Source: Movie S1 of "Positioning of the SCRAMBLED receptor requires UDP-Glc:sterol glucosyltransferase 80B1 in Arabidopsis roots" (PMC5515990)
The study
The authors compare wild-type Arabidopsis thaliana with plants mutated in the sterol glucosyltransferase genes UGT80A2 and UGT80B1. They examine sterol glucoside content, root epidermal patterning into hair (H) and non-hair (N) cell files, and reporters of cell fate regulators.

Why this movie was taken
It is the wild-type reference for a matching movie of the ugt80B1 mutant. It is a single-panel confocal time-lapse of living root epidermis focused on two adjacent cell files. Green is SCM:GFP, a GFP fusion of SCRAMBLED, a membrane-associated receptor-like kinase involved in positional signalling, driven by its own promoter. Red is probably propidium iodide marking cell walls, as in the related still figure; the movie legend does not name it. The related figure is from the elongation zone; the legend does not state the zone. Images were taken every 10 s; 10 frames, about 90 s. The legend gives a 10 µm scale bar, but none is evident in the frames supplied, nor is a clock or label.

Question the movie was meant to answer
Where is SCM:GFP in the cells of the two files, and does its distribution differ between files or change over time?

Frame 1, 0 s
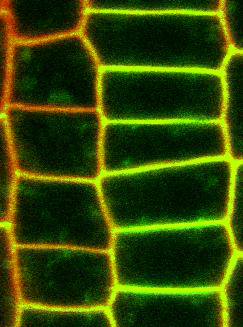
These are living root epidermal cells, whose hair (H) or non-hair (N) fate depends on position. In earlier work, cells over the cleft between two cortical cells become H cells, while those over a single cortical cell become N cells. SCRAMBLED (SCM) is a receptor-like kinase at the plasma membrane that helps read this position and lowers WEREWOLF expression in H-position cells. Feedback from the fate regulators then favours SCM accumulation in H cells (PMC3925829). This wild-type series asks whether the receptor's distribution differs between files and stays stable over about 90 s, as a reference for *ugt80B1*, in which altered sterol glucosides might disturb membrane proteins.

At the start, one file is clearly richer in SCM:GFP. Its shorter cells carry strong signal along their transverse faces, mostly at the top of the display range, so the real difference may be larger than it looks. In the longer cells beside them, some transverse walls are dominated by the probable propidium iodide stain and others carry a similar level of both. Greater SCM and shorter cells, a known H-cell trait (PMC4688357), suggest the bright file is H and its neighbour N, though the cortex that would confirm this is not visible. The shared side wall carries intermediate signal, but the two cells' membranes cannot be resolved there. Faint patches inside cells of both files probably include receptor in endomembrane compartments; a single frame cannot show whether they are moving.

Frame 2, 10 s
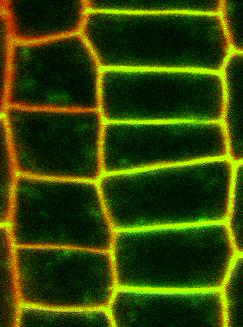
SCM keeps its file-level pattern, but its fluorescence has already begun to fall everywhere. In walls of both files that are not at the top of the display range, SCM:GFP loses about 7% over these 10 s, while the wall stain is unchanged. The presumed H cells' transverse faces still look constant, probably because they are too bright for a small loss to show. A fall shared by membranes of different cells, without loss of stain, is best explained by GFP bleaching; loss of receptor from every membrane at once is less likely. No cell gains or loses a labelled face, as expected if the file difference is built up through gene expression, delivery and removal over minutes to hours.

The internal signal also shifts locally. In one short cell, a compact patch beside the slanted transverse wall becomes fainter and more diffuse, while patches along the next transverse wall rootward or shootward of it persist. Larger patches in the upper cell of the SCM-poor file stay in place. The fading patch could be an endomembrane compartment drifting out of the optical section, but one interval cannot show endocytosis or secretion.

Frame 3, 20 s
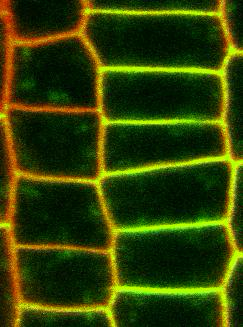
The difference in SCM between the files still holds at 20 s: the presumed H cells keep receptor-rich transverse faces and their neighbours' transverse walls stay receptor-poor. SCM:GFP in walls outside the clipped range falls by about another 7% while the stain stays level, which fits continued bleaching better than receptor leaving all membranes together.

The internal pool shifts only locally. The compact patch beside the slanted wall, already fading at 10 s, is no longer distinct; no patch nearby brightens to match, so it has probably dispersed or left the optical section. In the cell on the far side of the slanted wall, a compact patch lying against the next transverse wall becomes broader and extends slightly into the cytoplasm, while a second patch along the same wall persists. In the SCM-poor file, the upper cell's two main patches stay in place but change outline slightly. This looks more like small rearrangements within clusters of endomembrane than long-distance streaming, in which plant organelles can average about 1 µm/s (PMC4591342). The broadened patch could be a compartment leaving the membrane, but drift through the optical section or noise would look the same.

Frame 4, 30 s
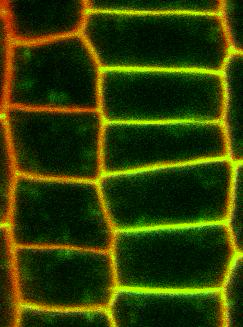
SCM keeps the same file-level pattern at 30 s: every receptor-rich transverse face of the presumed H cells persists. SCM:GFP in the less bright walls falls by about another 6%, again without a change in stain and without a rise inside the cells, so bleaching remains the likeliest cause. Within the SCM-poor file, the transverse walls are not equal. Some carry intermediate SCM:GFP while others are mostly wall stain; they dim together and keep the same ranking. Such variation could reflect wall age after cell division. Uneven staining is a weaker explanation, because these walls carry similar stain, but the angle of the section could still alter the ratio.

The internal pool remains largely local. In the cell beyond the slanted wall, the patch that had broadened is now weaker but still lies against the same membrane, and its partner persists. That weakens the idea that it was a compartment leaving the membrane; slight drift in focus or noise now fits better. The SCM-poor cell's main clusters also hold position, consistent with endomembrane jostling in thin cytoplasm, probably around a large vacuole, rather than directed transport.

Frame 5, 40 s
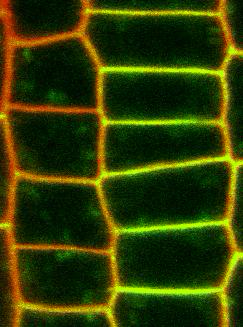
SCM:GFP keeps its file-level distribution at 40 s. The slanted wall between two presumed H cells now looks slightly poorer in receptor relative to wall stain, without a matching internal gain in either cell. The less bright walls of both files fall by about another 5%, and the slanted wall is among the first H-file faces to drop clearly below the top of the display range. General bleaching therefore explains its change better than a burst of endocytosis.

The receptor is also uneven along a single face. On the next transverse wall beyond the short cell, signal fades toward one end in both frames. The wall stain dips at the same place, so the wall probably tilts or leaves the optical section there; an SCM gradient within the membrane would not by itself weaken the stain.

In the cell on the other side of the slanted wall, both patches still lie against its opposite membrane, supporting the view that their earlier changes were fluctuations. In the SCM-poor file, the upper cell's cluster changes outline but stays beside the same transverse wall, again without directed transport.

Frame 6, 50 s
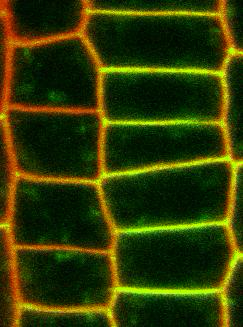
SCM:GFP keeps its file-level pattern, with receptor-rich transverse faces in the presumed H cells, while the general dimming continues by about 4%. Each of these faces combines the membranes of two cells from the same file, whereas the shared side wall combines one rich and one poor membrane, which could explain its intermediate signal. That cannot be the whole account: the file on the H cells' other side also shows receptor-rich ends of transverse walls, yet the side wall between those two rich files is well below most of the H cells' transverse faces. SCM may be lower on lateral faces, or side walls may cross the optical section at a different angle.

The receptor's fade toward one end of the transverse wall persists at 50 s, still shared by the stain, so a tilted wall fits best. The slanted wall is patchily poorer in SCM relative to stain, and a small similar spot is now distinct on the next-but-one transverse wall. Neither has a matching internal gain that would support endocytosis.

In the SCM-poor file, the upper cell's main cluster becomes smaller and more compact without losing peak brightness, and stays beside the same wall. This is probably local endomembrane condensing or turning in the optical section.

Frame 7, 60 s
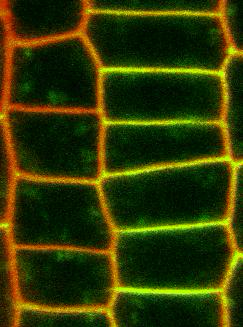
SCM:GFP again shows no visible transfer between the plasma membrane and internal compartments, and the presumed H cells stay receptor-rich as walls of both files dim by about another 5%. The small SCM-poor spot seen at 50 s on one transverse face persists and is slightly broader. It does not fill from the brighter membrane on either side, which suits slow lateral mixing: in other plant cells, FRAP shows that many plasma-membrane proteins are nearly immobile, with only about 19% of the receptor kinase FLS2 and 13% of PIN2 mobile over 60 s (PMC3865442). The spot could also be a local tilt of the wall. The fade toward one end of the next transverse wall persists too, still matched by weaker stain, as expected for a tilted wall.

Beyond the slanted wall, both internal patches still lie against the same membrane, one now slightly more compact. That face is marginally less dominated by SCM relative to stain, but the patches show no clear matching gain, so this is not evidence of endocytosis. In the SCM-poor file, one patch near the outer side wall of the upper cell tightens in place, consistent with local endomembrane jostling.

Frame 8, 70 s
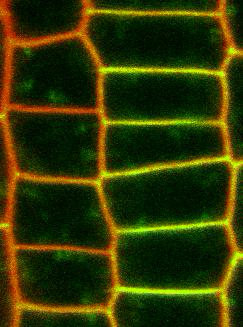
SCM:GFP keeps the same relative distribution at 70 s, with receptor-rich transverse faces in the presumed H cells and no visible net exchange with internal compartments. Walls of both files dim by about another 4% at unchanged stain. The slanted wall and the middle of the next-but-one transverse wall look slightly more dominated by stain, but neither adjoining cell gains internal signal, so bleaching remains likelier than endocytosis.

The fade at one end of the wall between them stays in place. Beside it, the receptor signal spreads as a diffuse haze into the cytoplasm of one cell in both frames, and the stain as well as the receptor is dimmer there. This favours a wall tilting through the optical section, its membrane seen obliquely, over a true SCM gradient, although nearby endomembrane could add to the haze.

In the SCM-poor file, the upper cell's clusters keep their places, and a patch in the cell below tightens slightly without travelling. These probable endomembrane compartments still show only local jostling.

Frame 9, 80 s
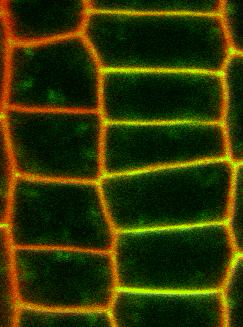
SCM:GFP stays in the same relative distribution at 80 s: the presumed H cells keep receptor-rich transverse faces, with no visible net transfer to internal compartments. The slanted wall is again more stain-dominated through its middle. The faces beyond it also dim now as they drop below the top of the display range, and the less bright walls of both files lose about another 4%. Bleaching can therefore make faces appear to fade at different times, without a local loss of receptor. Along part of the slanted wall the stain lies slightly to one side of the receptor. Many transverse walls in both files show a smaller or similar shift in the same direction, so part of it is probably a mismatch between the two channels; any extra shift here could come from a tilted wall or unequal receptor in the two membranes. Neither cell gains internal signal, so endocytosis remains unsupported.

Beyond the slanted wall, both internal patches still lie against the opposite membrane, the stronger one slightly tighter. In the SCM-poor file, the upper cell's clusters sharpen in place, and a faint patch near a corner of the cell below becomes a little more distinct. These probable endomembranes are rearranging locally while the file-level membrane pattern persists.

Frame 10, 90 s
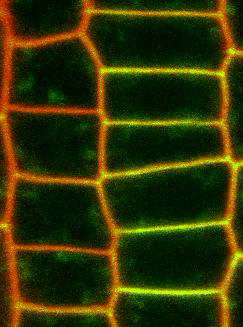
SCM:GFP ends the series in the same file-level pattern, with receptor-rich transverse faces in the presumed H cells and poorer ones in their neighbours. Absolute signal is lower: over about 90 s, the less bright walls of both files lose about 38% of their SCM:GFP fluorescence at constant stain. This steady, shared loss is probably bleaching and is not explained by dye uptake, though a slow receptor loss hidden within it cannot be excluded. Because the relative difference persists, no visible redistribution between files has occurred, as expected if it is maintained by slower expression and turnover. In earlier work, SCM was removed by endocytosis and degraded in the vacuole (PMC6465271), but no such transfer is resolved here.

Along the slanted wall, the stain again lies slightly to one side of the receptor. Many other transverse walls show a shift in the same direction, so part of it is probably a channel mismatch, and it does not show which cell holds more SCM.

Beyond the slanted wall, one internal patch blurs while its partner stays against the same membrane. In the SCM-poor file's upper cell, a small patch near one transverse wall fades while the main cluster holds position. These probable endomembranes show only local fluctuation, with no resolved trafficking event.

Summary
Root epidermal cells take hair or non-hair fate by position. In earlier work, the receptor-like kinase SCM helped cells read that position and lowered WEREWOLF in the H position; feedback then favoured SCM in H cells (PMC3925829). From 0 to 90 s, the presumed H file kept receptor-rich transverse faces, while its neighbour kept poorer ones. The movie legend also calls the richer file H, but fate remains inferred here because the cortex is not visible.

The pattern is stable, but the fluorescence is not. Walls of both files that are not clipped lose SCM:GFP steadily from the first interval, about 38% by 90 s, while the stain changes by less than 1%. The presumed H cells' faces look constant at first only because they start at the top of the display range. GFP bleaching is the likeliest cause: the loss is shared across cells and is accompanied by no internal gain. Dye uptake does not fit. In the SCM-poor file's upper cell, the main internal patch shrinks to about half its area while its peak brightness is maintained, and it stays near the same wall. In a short H-file cell, a patch beside the slanted wall disappears by 20 s. Probable endomembranes therefore rearranged locally, with no resolved endocytosis or secretion.

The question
The movie answers partly. SCM:GFP lies mainly at cell boundaries, presumably in the plasma membrane, with fainter internal patches in both files. The file difference is clear throughout: at 90 s, when little is clipped, the presumed H cells' transverse faces are on average nearly twice as bright as their neighbours', although the faintest H face and brightest N face are close. The shared side wall is intermediate, but its two membranes cannot be separated. No switch between files or large transfer from membrane to interior is visible. The bleaching-like fall prevents a claim that receptor abundance was constant. Slower changes, cell fate and any *ugt80B1* effect cannot be judged from this movie alone. In the matching mutant movie, wall GFP does not fall over 20 frames, so imaging settings may differ and absolute brightness should not be compared.

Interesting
Transverse walls in the SCM-poor file roughly alternate between intermediate and stain-dominated, at 0 s and still at 90 s, with similar stain in each. Sister-cell pairs separated by walls of different age could produce this. Confidence is moderate for the pattern, low for the cause. Lineage imaging with separate channels would test it.

Side walls carry less receptor than most neighbouring transverse walls, even where both adjoining files look SCM-rich. On the H file's far side, the next file shows receptor-rich wall ends, yet the side wall between them is about as dim as the one shared with the N file. The SCM-poor file's far side wall is also stain-dominated beside another file with mostly rich wall ends. Receptor could be lower on lateral faces, or these walls could be cut at a different angle; confidence is low. Two adjoining rich files are also unexpected if SCM marks H cells, because H files rarely touch (PMC4688357). Wider z-stacks showing the cortex and super-resolution imaging of both membranes would help.

The main internal patch keeps its peak brightness while walls lose over a third of theirs. It may be condensing, entering focus, receiving unbleached receptor, or partly autofluorescent. Confidence is low because patches are faint. Non-GFP controls, laser-dose tests, FRAP and trafficking markers would distinguish these.

